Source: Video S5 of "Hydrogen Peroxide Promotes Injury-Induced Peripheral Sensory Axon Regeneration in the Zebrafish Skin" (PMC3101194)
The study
The authors injure the tail fin skin of living, anaesthetised zebrafish larvae, cut single branches of touch-sensing Rohon-Beard (RB) neurons with a two-photon laser, and film the axons to ask how skin damage and axon behaviour are related.

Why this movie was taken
It tests the range over which a fin wound might affect axons. The fin tip was amputated and an RB axon branch was cut more than 50 µm from the amputation site. No other treatment is mentioned. The RB peripheral axon arbor is labelled with GFP: green over a grey transmitted-light view of the fin in the first frame, white on black in the last. In the first frame the arrow should mark the laser cut and the dashed line the amputation plane, as in the paper's figures. Red lines, labelled "Trajectories", trace axon tip positions over time. Frames are confocal projections, one stack every 30 min for 12 h, about 78 to 90 h post-fertilization. No scale bar or clock is visible in the two frames seen.

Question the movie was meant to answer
How do the branches of the arbor behave over time after a cut made at a distance from the amputation wound?

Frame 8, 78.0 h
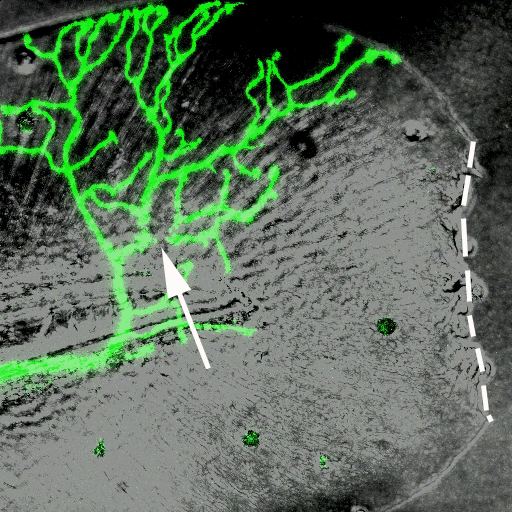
A Rohon-Beard neuron senses touch through a peripheral axon that branches within the skin; its cell body, outside this view, lies in the dorsal spinal cord. In other work, these free endings run between the two epidermal layers (PMC12114523), and arbors keep their territories partly by repelling one another. Here the GFP-labelled axon leaves a thick trunk along the body axis and fans through the fin fold toward its edge. Much of the distal fin shows no labelled axon, though unlabelled neurons probably innervate it.

The experiment combines two injuries: loss of the fin tip, and a cut in one branch more than 50 µm away. Wounded keratinocytes are known to release signals such as hydrogen peroxide, which can promote sensory axon regeneration in larval skin (PMC4742856), so the test is whether wound signals reach this far and alter the growth of cut or intact branches.

The skin is freshly wounded, with a puckered edge and rounded, probably damaged or extruding cells along the amputation plane. At the arrow, a short gap separates the proximal stump from GFP-filled branches beyond it. Those branches are still largely continuous, so degeneration is not yet visible. A thin process seems to join them to the larger arbor above; a projection cannot distinguish connection from crossing, so which branches have lost their cell body is uncertain.

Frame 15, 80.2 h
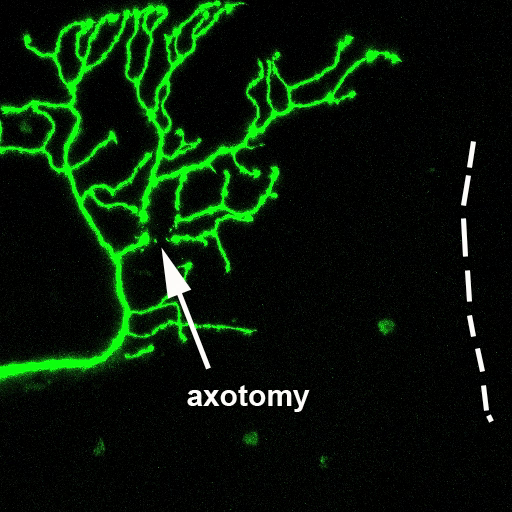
The arbor has had no time to grow, retract or degenerate: this is the same starting state shown without the transmitted light, so no biological time has passed and the view says nothing about stability.

The GFP view, now labelled "axotomy", does show the injury better. Small GFP-positive specks, probably axon debris, lie in a gap between the trunk's stump and several branch ends. The large branch rising toward the fin edge also appears to end at this gap, so the cut may have hit a branch point. The upper arbor may therefore be detached too, unless a thin process from the neighbouring branch truly joins it.

Away from the cut, the possibly detached branches remain largely continuous. In other work, severed axons stay whole for a lag period, then fragment abruptly (Wallerian degeneration; PMC3780720); fragmentation would reveal which branches lost their cell body.

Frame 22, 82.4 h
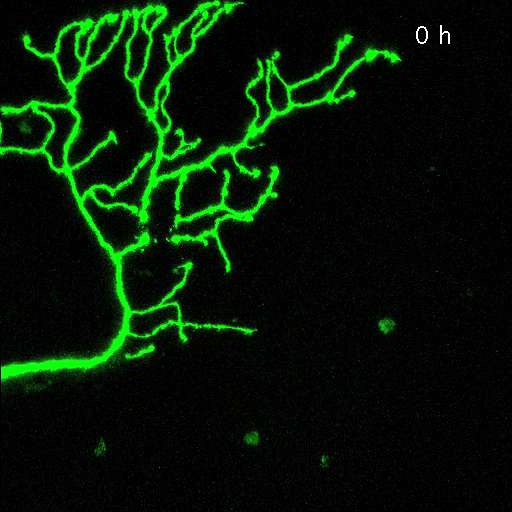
The arbor has not yet had time to respond: the movie's own clock reads 0 h, so this is the baseline shortly after injury, about 78 h post-fertilization.

With the arrow gone, the side branches just proximal to the cut can be followed back to the trunk. Two of them end right against the large upper arbor. They still have their cell body, so together with the stump they can show whether connected axons grow into the territory beyond the cut or toward the distant amputation. Across the gap, the separated branches are still filled with GFP and largely continuous, apart from beads and specks at the ends next to the cut. That fits the lag before Wallerian degeneration seen in other work, but does not prove which of them are detached. Any fragmentation, regrowth or retraction should be measured from here.

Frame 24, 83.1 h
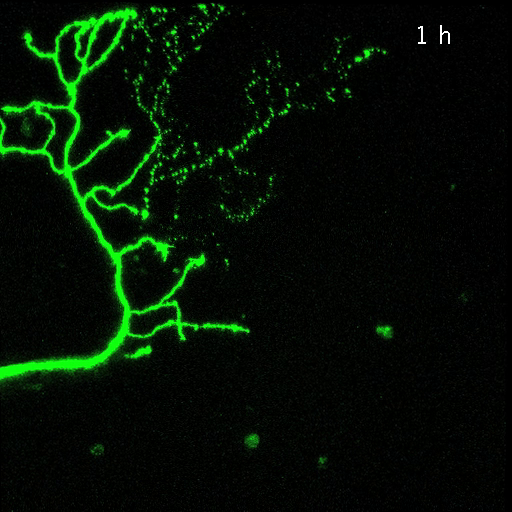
The severed branches undergo Wallerian degeneration, settling which parts lost their cell body: both the lower cluster and the large upper arbor. The lower cluster beads within the first half hour while the upper arbor stays smooth; by the movie's 1 h mark, the upper arbor has also broken into GFP-filled fragments along its former paths. This staggered timing suggests two separately detached pieces. The thin process between them fragments together with the lower cluster, so it probably touched or crossed the upper arbor without joining it. In other work, such breakdown is an active axonal self-destruction programme involving NAD+ loss and cytoskeletal collapse. The lower fragments are already sparser, consistent with clearance, though no engulfing cell is labelled.

Branches still attached to the trunk remain continuous and start to grow at once. Within half an hour the stump spans most of the gap with a broad, spiky tip resembling a growth cone. The uncut branch below it lengthens distally, and a neighbouring side branch extends to the upper arbor and alongside it as it fragments. This suggests early growth toward the vacated territory, but says little yet about any influence from the amputation.

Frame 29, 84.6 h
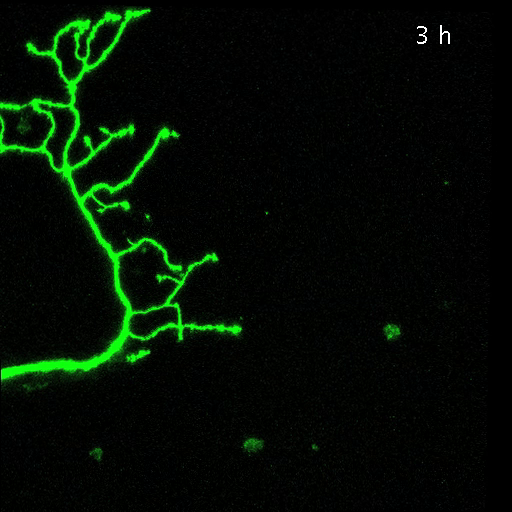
The axon remnants are almost entirely cleared, while the surviving branches move only modestly, some outward and some back. GFP-positive debris still covers about a quarter of the upper arbor's original area at 1 h on the movie's clock, about 1% at 2 h, and only a few specks later, one of them beside the cut. Some fragments pass through faint, hazy clusters before they disappear. This fits uptake and breakdown by phagocytes; in larval zebrafish, skin keratinocytes engulf nearly all such debris (PMC10110399). Acidic phagosomes would also quench GFP, so loss of signal need not mean complete digestion.

The presumed stump loses its spiky tip, then lengthens by bending toward the nearest uncut branch and lies beside it by 3 h. That branch puts out a short sprout and creeps distally by about a twentieth of its starting distance to the amputation. The lowest branch swells at its tip and draws back. Higher up, the short side branch retracts slightly, another forms side twigs, and the branch that had reached the debris holds its position until a small growth tip appears. The vacated skin remains largely uninnervated and no shared heading toward the amputation is evident; clearing debris has not by itself released rapid reinnervation.

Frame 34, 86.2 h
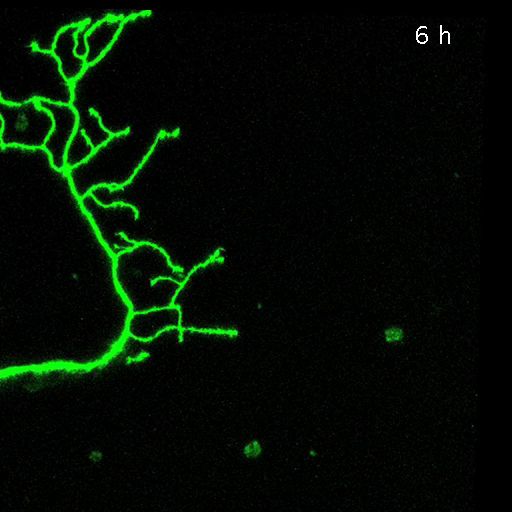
The surviving arbor is still remodelling at its tips, but it is exploring locally rather than reinnervating the emptied skin. Between about 3 and 6 h on the movie's clock, the trunk and main branches stay fixed while fine twigs extend and withdraw. One twig on an upper branch lengthens steadily back toward the body. Its neighbour reaches almost to the parent axon and then shortens, perhaps through the self-repulsion described for these arbors in other work, though spontaneous turnover would look the same. Below them, a short branch loses a side twig, then extends and curves. A sprout near the trunk thickens and lengthens, and a second appears beside it late on.

Toward the vacated territory, one branch advances only slightly and forks at its tip, while the lowest branch stalls. The neuron can therefore still grow, yet its tips show no shared bias toward the amputation. Wound signals are probably too weak at this distance, but poor intrinsic regrowth or inhibitory skin could also explain it.

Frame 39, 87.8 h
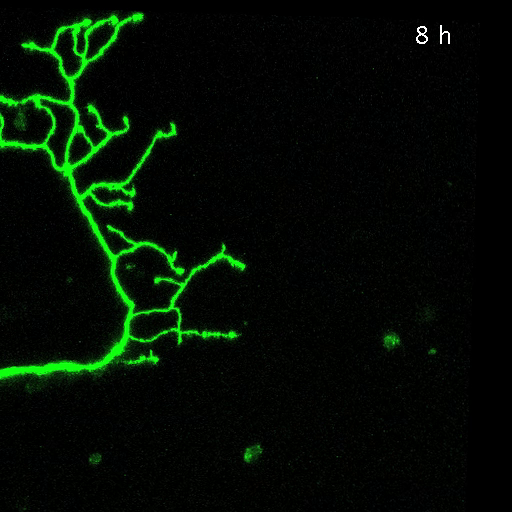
The neuron is still testing its surroundings through tip turnover, but the branch facing the vacated territory now makes a clear advance. Between about 6 and 7 h on the movie's clock its compact forked tip splits into two thin twigs. The distal twig briefly puts out finer side processes and then thickens, while its sister shortens. This looks like a growth cone dividing and favouring one daughter, probably as microtubules invade and stabilise it. By 8.5 h the tip has covered nearly a tenth of its remaining distance to the amputation.

Elsewhere gains only slightly exceed losses. The cut stump forks near its tip yet makes no net distal advance beside its neighbour. The short curved branch gains and then largely loses a basal twig, a new twig grows beside an upper branch, and two upper tips bend sharply. The sprout beside the trunk's bend begins to lengthen. The lowest branch still stalls and grows beaded yet stays continuous, so the beading may reflect cargo accumulation rather than degeneration.

The upper twig that had shortened now reaches its parent axon again, or overlaps it in projection, which weakens the earlier self-repulsion suggestion. One distal advance does not establish attraction to the amputation.

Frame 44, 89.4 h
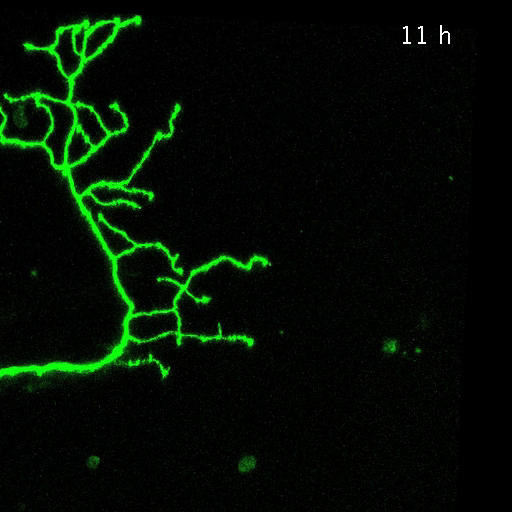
The neuron's slow net growth continues, so its branches keep the capacity to extend late after injury: the arbor around the cut lengthens by roughly 8% between about 8.5 and 11 h on the movie's clock. The branch facing the vacated skin drops its remaining side twig and advances with a curling tip, at about the pace of the preceding hours. An upper branch, the one that met the degenerating arbor in the first hour and then paused, turns and climbs toward the fin edge into skin that arbor had occupied, so this territory is not closed to growth. Behind the leading branch a new twig sprouts, lengthens for about an hour, then nearly stops. The beaded lowest branch, which had stalled and shortened, regains length and adds a side twig, supporting the view that its beading was not degeneration.

Headings stay mixed: tips run distally, toward the fin edge or back toward the trunk. This still gives no clear sign of guidance by the amputation, and most of the emptied skin stays bare.

The short curved branch draws back near its neighbour but then re-extends, and a gap stays visible between them, so contact repulsion is not shown. One upper twig lies against its parent axon throughout and another reaches it at 11 h. Overlap at different depths could explain such contacts.

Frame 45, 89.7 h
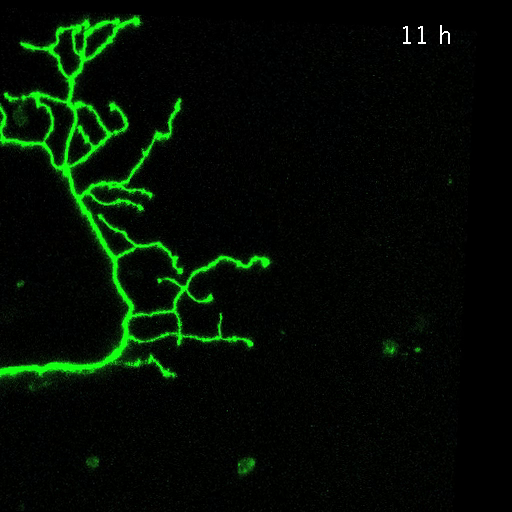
The neuron keeps extending fine twigs, but in this last half-hour step its longest branches pause, so the modest net growth seen earlier is already uneven. The branch facing the vacated skin holds its position while its tip rounds into a compact bulb, probably a paused growth cone. The lower branch also stays put, yet its side twig lengthens clearly and its shaft looks smoother, further evidence that the beading was not degeneration.

Other tips mainly steer. The sprout beside the trunk's bend exchanges its spiky, downturned end for one pointing distally, and the twig behind the leading branch curls upward. Such turning probably reflects actin-rich protrusions being stabilised on one side. One upper branch advances slightly toward the fin edge. A short upper twig that had rested against its parent axon separates from it, so that contact was not a lasting fusion.

One sprout turning distally is not attraction. After 11 h the distal skin remains bare, consistent with little wound influence at this range, though without an uninjured-skin control here, slow intrinsic regrowth remains possible.

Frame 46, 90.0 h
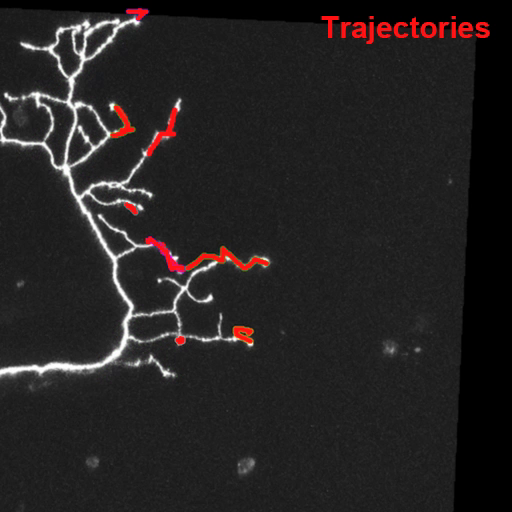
The arbor has not visibly changed: this is the same final state with tip histories drawn on it, so it adds no new growth but sums up 11 to 12 h of it. The traces show that individual tips of one neuron behaved very differently, so growth was probably controlled largely at each growth cone.

The uncut branch facing the vacated skin made the longest run, distally and with zigzags that fit repeated pausing and steering. Its tip covered a little over a quarter of its starting distance to the amputation plane. The cut stump's trace is shorter: it runs obliquely from the cut to the place where that neighbour started, and ends there. An upper branch climbed toward the fin edge and another doubled back on itself. The lowest branch's trace folds over because it drew back and then re-extended with little net gain, and one tip is marked by little more than a dot.

Such mixed headings argue against strong guidance by the distant amputation. Not every tip is traced, and weak attraction of the longest branch cannot be excluded without comparing nearby wounds and uninjured skin.

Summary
A Rohon-Beard neuron covers fin skin with a touch-sensitive arbor whose branches survive only while connected to the cell body. At 0 h on the movie's clock, the fin tip is amputated and a distant branch point appears cut, leaving two detached pieces still filled with GFP. By about 1 h both have fragmented, the lower cluster first, consistent with Wallerian degeneration. By about 2 h only about 1% of the debris area remains, probably engulfed by skin keratinocytes, as in other larval work (PMC10110399).

The trunk and connected branches persist. The presumed stump spans most of the gap within half an hour, bends toward a neighbouring uncut branch by 3 h and then makes no further net advance. Fine twigs extend and withdraw throughout, while net growth rises slowly. The uncut branch beside the stump advances distally in steps from the first hour to 11 h, an upper branch climbs toward the fin edge after 8 h, and other tips turn back or retract and recover. Actin and microtubule dynamics at individual growth cones probably drive this, though neither is labelled. Most of the emptied skin remains bare.

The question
After a cut far from the amputation, detached branches degenerate and connected branches grow modestly, without a shared direction. The 0 h frame shows the starting arbor, 3 h the stump's early regrowth and halt, 11 h the late growth, and the trajectories frame the mixed headings. The uncut leading branch covers a little over a quarter of its starting distance to the amputation, another branch climbs toward the fin edge, one folds back and the lowest makes little net progress.

The movie clearly answers how this arbor behaved, but only partly whether distance removes the wound's influence. In the companion movie of a cut in an unamputated fin, traces stay close to the tips; when the cut lies next to the amputation, several branches run far toward the wound. This arbor looks intermediate, and its stump does not head for the wound. Each movie shows one animal, their scales are not given, not every tip is traced, and the longest trace here runs distally.

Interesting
1. The stump starts faster than any uncut branch but stops after 3 h beside one that goes on to grow farther. Self-repulsion may limit the stump's regrowth; I am moderately sure of the behaviour, but not the cause. Ablating the neighbouring branch should let the stump continue.

2. One twig lies against its parent axon from about 7 to 11 h and then separates, while closed loops in the proximal arbor last from 0 to 11 h. Long self-contact would conflict with simple self-repulsion, but overlap at different depths could look identical. Confidence is low. High-resolution stacks, or photoactivated GFP spreading through a loop, would test this.

3. Two side branches abut the upper arbor at 0 h and both survive its fragmentation, so degeneration probably did not spread through contact. They then differ: the short one withdraws and barely gains, while the long one extends in the first hour, pauses, and climbs into the emptied skin after 8 h. I am fairly sure of the behaviour, less sure why they differ. Delaying degeneration with Wld(S), or labelling and blocking phagocytes, would test whether debris or its clearance affects neighbouring growth.

